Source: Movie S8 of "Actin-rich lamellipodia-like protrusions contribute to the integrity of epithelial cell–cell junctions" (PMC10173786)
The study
The authors use cultured Madin-Darby canine kidney (MDCK) epithelial cells to study how the actin cytoskeleton, the membrane-binding protein MTSS1 and the actin-assembly factors WAVE-2 and Arp2/3 act at cell–cell junctions. They combine electron microscopy, proteomics, inhibitors, gene knockout and live imaging.

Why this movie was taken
It is the solvent control (DMSO) for a companion movie of cells treated with CK-666, an Arp2/3 inhibitor. The cells are in a confluent monolayer on collagen-coated glass and express EGFP-tagged LifeAct, a marker for F-actin, shown in grey (brighter means more marker). Signal level differs between cells, so dark areas around bright cells are not necessarily empty. Single panel, live confocal imaging with a 63× water objective at 37 °C. The printed clock runs from 00:00 to 05:00, most likely minutes:seconds (units are not labelled), with about 31 distinct frames, so probably about 10 s apart. No scale bar is visible.

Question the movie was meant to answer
How is F-actin distributed at the borders of untreated cells in a monolayer, and does it change over time?

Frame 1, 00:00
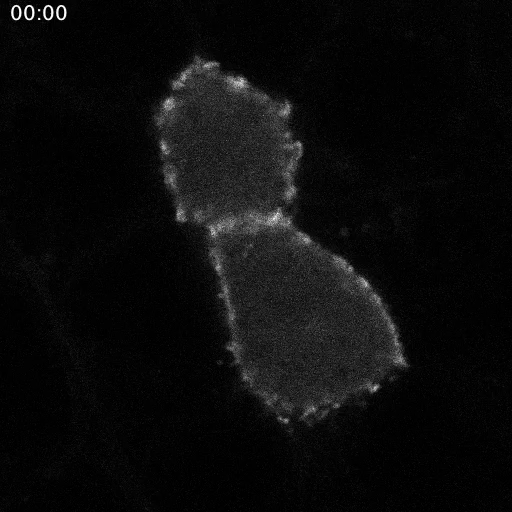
These are MDCK epithelial cells, which hold a continuous sheet together through E-cadherin junctions backed on each side by cortical actin. That cortex must keep renewing itself: in other epithelia WAVE-2 and Arp2/3 are found at adherens junctions, and branched assembly there goes on even in mature monolayers [PMC12669973], pushing membrane against the neighbour while myosin-bearing bundles pull. MTSS1, through its membrane-binding I-BAR domain, promotes protrusions and F-actin accumulation at cell–cell borders [PMC11615175], so it could link membrane shape to actin assembly. This DMSO control shows how junctional actin behaves with Arp2/3 uninhibited.

Two adjoining cells express LifeAct strongly; their neighbours are nearly dark, with only faint borders, so along most of the outline the F-actin can be assigned to one side of the junction. It is concentrated at the borders but unevenly, as short dense patches, up to about three times the cytoplasmic haze, separated by weaker stretches. The upper cell's edge is scalloped, with small outward bulges and a hooked projection on one flank, probably local actin-driven protrusions against unlabelled neighbours; in one optical plane, a sheet seen edge-on would look like a spike. The lower cell's long sides are smoother, perhaps under more tension, while its far end is ragged. The border the two share is broader and more diffuse, since both contribute actin there and the membranes may overlap obliquely. The haze is probably LifeAct not bound to filaments. No stress fibres and no darker nucleus appear, so the plane probably misses both the cell base and the nucleus. Whether the patches turn over cannot be judged yet.

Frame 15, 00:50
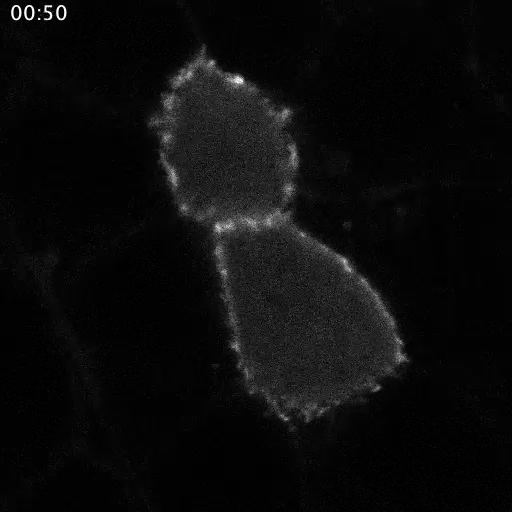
The upper cell is remodelling its junctional actin within tens of seconds while it stays joined to its labelled neighbour, which answers the open question: many patches do change, though not all at the same rate. On one flank the hooked projection flattens over about 30–40 s into a smooth, actin-lined curve, and lower on that flank a patch puts out a small fork by 10–20 s that is gone by 00:50. On the opposite flank a small spiky protrusion appears by 10 s, lengthens by about 20 s and persists, and a thin spike grows from the cell's far tip, probably along the seam between two dark neighbours. This fits local bursts of assembly, plausibly WAVE-2/Arp2/3-driven, pushing membrane into a neighbour before filaments disassemble or the neighbour pushes back, although the control alone cannot identify the nucleator.

One dense patch near the tip brightens early and stays put, so some sites keep assembling or stabilise their filaments. The shared border narrows into a beaded line, perhaps as overlapping membranes straighten, though a slight focus change could contribute. Contacts with the dark neighbours cannot be followed directly, because their side of the junction is barely labelled.

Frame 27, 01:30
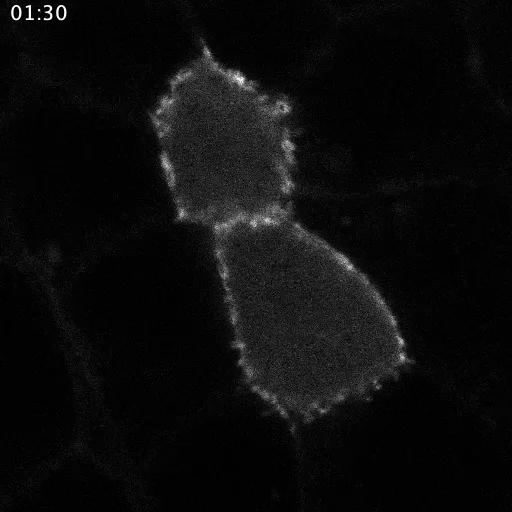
The upper cell keeps rebuilding its junctional actin while staying joined to its labelled neighbour, and individual protrusions now change form rather than simply appear or vanish. The thin spike on one flank is still distinct at 01:00, but by 01:20 it has merged into a broader, actin-rich wedge. A likely explanation is that branched assembly widened its base, though the spike may instead have retracted as neighbouring patches grew. On the opposite shoulder, a compact patch loosens and then forms a small ring by 01:30, perhaps actin around a membrane fold or a neighbour's finger seen in cross-section.

The dense patch near the tip persists but spreads along the edge, so the site lasts while the distribution of F-actin within it changes. The corner beside the shared border sharpens and the flank below the ring straightens, suggesting local changes in tension. The tip process strengthens in line with the neighbours' seam, supporting its placement there, although those neighbours' borders have brightened several-fold since the start while the labelled cells' haze has not, so a shifting focal plane may contribute. The lower cell's long sides stay smooth.

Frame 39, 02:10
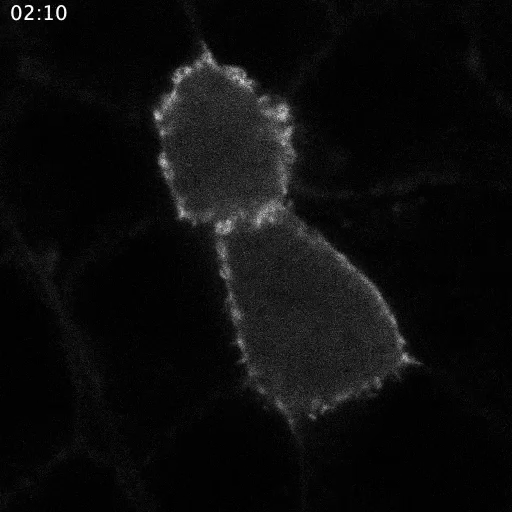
The two labelled cells now redistribute actin along the border they share, so the renewal is not confined to contacts with dark neighbours. The beaded line becomes uneven by about 01:50: its middle thins while a lobed cluster builds at each end, one of them beside the three-cell corner on the shoulder's side. The thinned stretch still carries about twice the signal of the cytoplasmic haze, so the border stays lined with F-actin. Local assembly with loss between the clusters would explain this, perhaps with membrane folding, but with both cells labelled the contributor cannot be identified.

In the upper cell, the shoulder ring fills into a compact patch within about 20 s and then persists, so the ring was a passing stage of that site. The flank below loses its lower patches and thins to a line as actin gathers higher up. The opposite wedge shrinks to a small point, and the long-lived patch near the tip bulges outward.

The lower cell is changing too: one long side becomes beaded, and a far corner extends a spike, probably between neighbours, while its bowed side keeps its curve. The two labelled cells remain joined.

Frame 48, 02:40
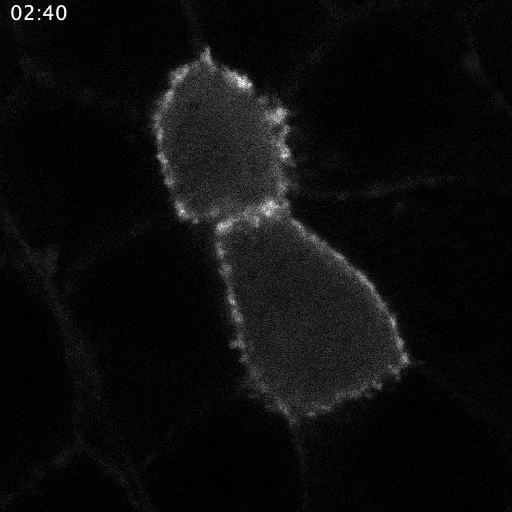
The upper cell goes on dismantling protrusions at some junctional sites while reinforcing others. The small point left from the wedge disappears between 02:20 and 02:30, and that flank becomes a smooth, actin-lined curve, as the hooked projection did earlier. This probably reflects filament disassembly with the neighbour or cortical tension pushing the membrane back. Meanwhile the long-lived patch near the tip condenses and brightens, either through new assembly or through compaction of existing filaments. The shoulder patch persists, and the flank below it, recently thinned, regains patches with short outward spikes, so an emptied site can be reused.

Not every change reverses. At the three-cell corner, a narrow dark slit has separated the upper cell's flank from the end of the shared border, probably the edge of a dark neighbour wedged between the two labelled cells; by 02:20–02:30 actin bridges it and flank and border meet. The cluster there becomes denser, the gap between the two clusters partly refills, and a small bulge faces the lower cell. The shared border now runs more obliquely than at the start. The lower cell's corner spike shrinks and fades. The dark neighbours' borders keep brightening, so a slow focus shift may contribute to the changed outline.

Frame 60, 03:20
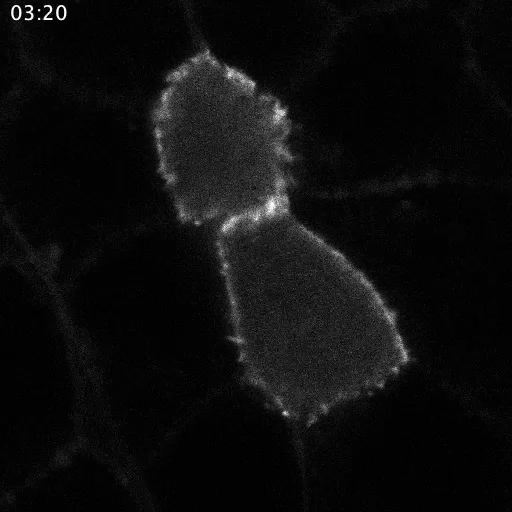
The two labelled cells now fill in the thin stretch of their shared border, so its earlier weakening was temporary. Actin between the end clusters condenses into a distinct bead by 03:00–03:10, and by 03:20 the beads have joined into a thick band, thickest beside the three-cell corner on the shoulder's side. At its weakest point the band is now nearly three times as bright as the cytoplasmic haze, against about twice at 02:00. New assembly between the clusters would explain this, though membranes sliding into overlap could also contribute, and either cell could be the source.

Against its dark neighbours, the upper cell redistributes actin again. Below the shoulder, a compact patch gives way within about 10 s to a slanted spike, and by 03:20 the flank carries several outward spikes, probably fingers or small sheets pushed into the neighbour. The shoulder patch narrows against the edge. The patch near the tip bulges at 03:00, then flattens and loses about a third of its signal within 10 s, so even a long-lived site varies in how much F-actin it holds or how much lies in the plane. The tip process shortens.

The lower cell's beaded side smooths into a line, except for a small spike that lengthens, showing that neighbouring stretches behave independently.

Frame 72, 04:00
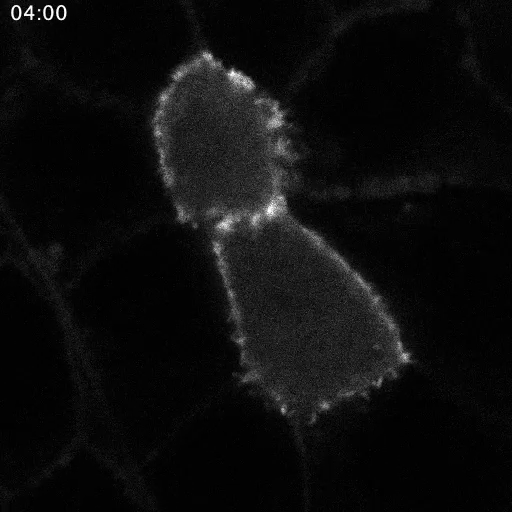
The shared border's filled band thins into beads again, so this contact has now weakened, filled and weakened within about two minutes. The band separates through 03:40–03:50, and by 04:00 it consists of an end cluster, a small middle bead and the larger mass beside the three-cell corner. The stretch between them stays about twice as bright as the cytoplasmic haze, so the border is thinned rather than stripped of F-actin. Filament loss between sites that keep assembling would explain this, though shifting membrane overlap could contribute.

On the flank below the shoulder, the upper cell extends one spike to a hooked tip by 03:40, then draws it back to a diffuse stub by 04:00, probably a finger or the edge of a small sheet pushed into the neighbour and then withdrawn. The dense shoulder patch persists, and a fainter arch of actin runs from it toward the tip, perhaps around another membrane fold. The dimmed patch near the tip recondenses and brightens. The opposite flank becomes more continuous.

The lower cell's small side spike shortens as new ones appear near the adjacent corner. Its bowed long side straightens slightly inward, perhaps under altered tension. However, the dark neighbours' borders are now several times brighter than at the start while the labelled cells' haze is unchanged, so the focal plane is probably drifting and could change the apparent curve.

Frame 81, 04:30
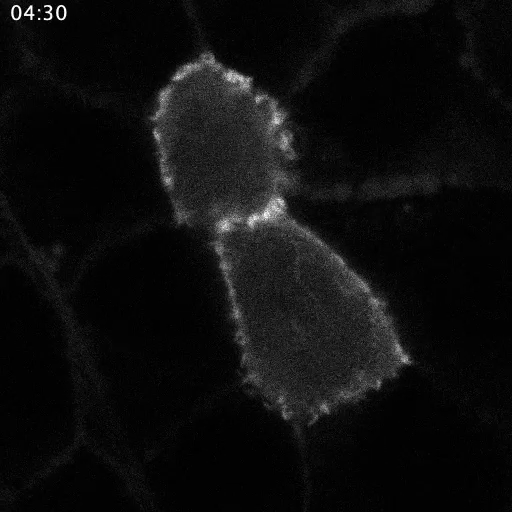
The two labelled cells regroup actin along their shared border without restoring the full band. By 04:10 the middle bead has joined the mass beside the three-cell corner, and by 04:30 they form one thick oblique segment, still weakly linked to the cluster at the other end. This half of the border has gained nearly a third in F-actin signal since 04:00, whereas the other half has not, so the contact is becoming asymmetric, through local assembly or because more membrane overlaps there.

Below the shoulder, the upper cell replaces its fringe of spikes with a compact patch by 04:10, which lengthens along the outer edge by 04:30, perhaps as neighbouring protrusions merge. The shoulder patch and its arch persist, with a bead condensing at the arch's inner end, while the patch near the tip becomes grainier. The opposite flank splits around a new outward point, so its continuity was temporary.

In the lower cell, the corner spikes shorten. At 04:30 a faint internal filament appears and one long side looks hazier inward; a focus shift could explain both, so new bundle assembly cannot be inferred.

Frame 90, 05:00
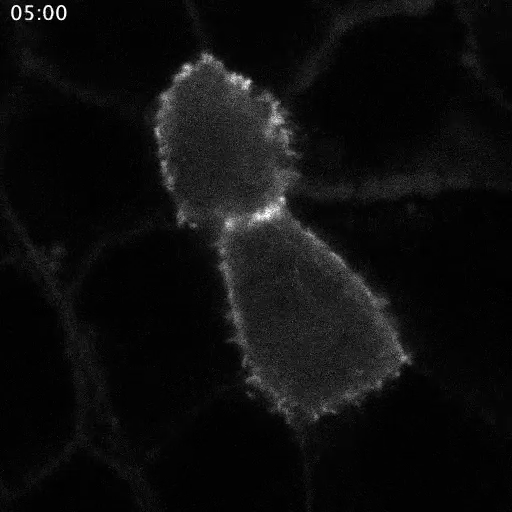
The cells end the movie still rebuilding junctional actin while the two labelled cells stay joined. Below the shoulder, the upper cell stretches its compact patch into a slanted spike by 04:40, then breaks it into a fringe of short outward spikes by 05:00. Patch and fringe thus look like alternating states of one site, probably as branched actin pushes fingers or small sheets into the neighbour and then disassembles. The dense shoulder patch remains while the arch's inner bead fades; the opposite flank's outward point flattens and a clump condenses nearer the tip. The long-lived patch near the tip persists.

Along the shared border, the lobed segment smooths into a straighter band and its densest part moves away from the three-cell corner, so the corner itself is not a fixed assembly site.

The lower cell grows small spikes along its long sides. Its internal filament, seen from 04:30, is still visible at 05:00 in the same place, so it is probably a real bundle rather than noise, although a drifting focal plane may be what brought it into view. The control cannot say how much of this turnover needs Arp2/3; that takes the CK-666 comparison or loss of the complex.

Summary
Epithelial cells keep adhesive borders intact while renewing the actin behind them. In other epithelia, branched assembly continues at adherens junctions even in mature monolayers [PMC12669973] and is thought to push membrane outward, while myosin tension and disassembly draw it back. Here, two LifeAct-expressing MDCK cells among dim neighbours concentrate F-actin at their borders in uneven patches. The upper cell loses a hooked projection within about 40 s, turns a spike on the opposite flank into a wedge by 01:20, and smooths that flank by 02:30. Its shoulder actin forms a ring at 01:30 and a patch by about 01:50, which then lasts to the end with a fainter arch beside it, while the flank below alternates between patches and spiky fringes until 05:00. The shared border gathers into clusters by about 01:50, fills at 03:20, thins into beads by 04:00, and partly regroups by 04:30 into a denser segment that is straighter at 05:00. Its weakest stretch always stays about twice as bright as the cytoplasm or more. Not all change is cyclic: a dark slit at the three-cell corner closes by 02:30, the shared border becomes more oblique, and its total signal rises by about 40% between 02:00 and 04:30. The lower cell remodels less along its long sides, with small spikes mainly near its far end. The two labelled cells never visibly separate. Local assembly and disassembly probably drive these changes, but the dark neighbours' borders brighten steadily, twofold to more than tenfold, while the labelled cells' haze stays level, so slow focus drift probably contributes to the gradual trends.

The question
F-actin is concentrated at cell borders in patches, beads and short outward spikes, above a weak cytoplasmic haze; the denser patches are about three times as bright as that haze. It changes continually: structures form, merge and vanish within about 10–60 s, while the overall border enrichment lasts all five minutes. The clearest evidence is the flank below the shoulder, which differs at 00:00, 02:40, 04:00 and 05:00 and extends then withdraws a hooked spike between 03:20 and 04:00, faster than the focus drifts. The movie answers distribution and change clearly for these two cells, but only partly for untreated monolayers: it shows one field and probably one plane, in DMSO. Alone it cannot show that Arp2/3 drives the turnover. In the companion CK-666 movie, the brightest cell keeps smooth, nearly even borders with few spikes and little movement over the same five minutes, as expected if Arp2/3 is needed for the protrusions. That cell is much brighter, though, and each condition is one field, so the comparison is suggestive.

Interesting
First, the patch near the upper cell's tip brightens early and stays at its site through 05:00, although it lengthens along the edge and its signal rises and falls. It may mark a lasting assembly site. I am fairly sure it persists, but unsure why; photobleaching tagged actin itself rather than LifeAct, alongside tagged WAVE-2 and MTSS1, would test whether filaments renew at a fixed site.

Second, the upper cell's flank below the shoulder makes fringes while the lower cell's long sides stay mostly smooth. Tension or the neighbour's own protrusions might set this difference. The contrast is clear, its cause speculative; laser cuts measuring junction recoil, and mosaics with neighbours in two colours, would separate these.

Third, the lower cell's side that bows outward at 00:00 loses roughly a third of its bow by 05:00, mostly after about 02:40, while staying curved. Rising tension or pressure from the neighbour could explain this. I am only moderately sure, because the focal plane was probably drifting at the same time. Fast z-stacks with a membrane marker, then myosin inhibition, would test it.

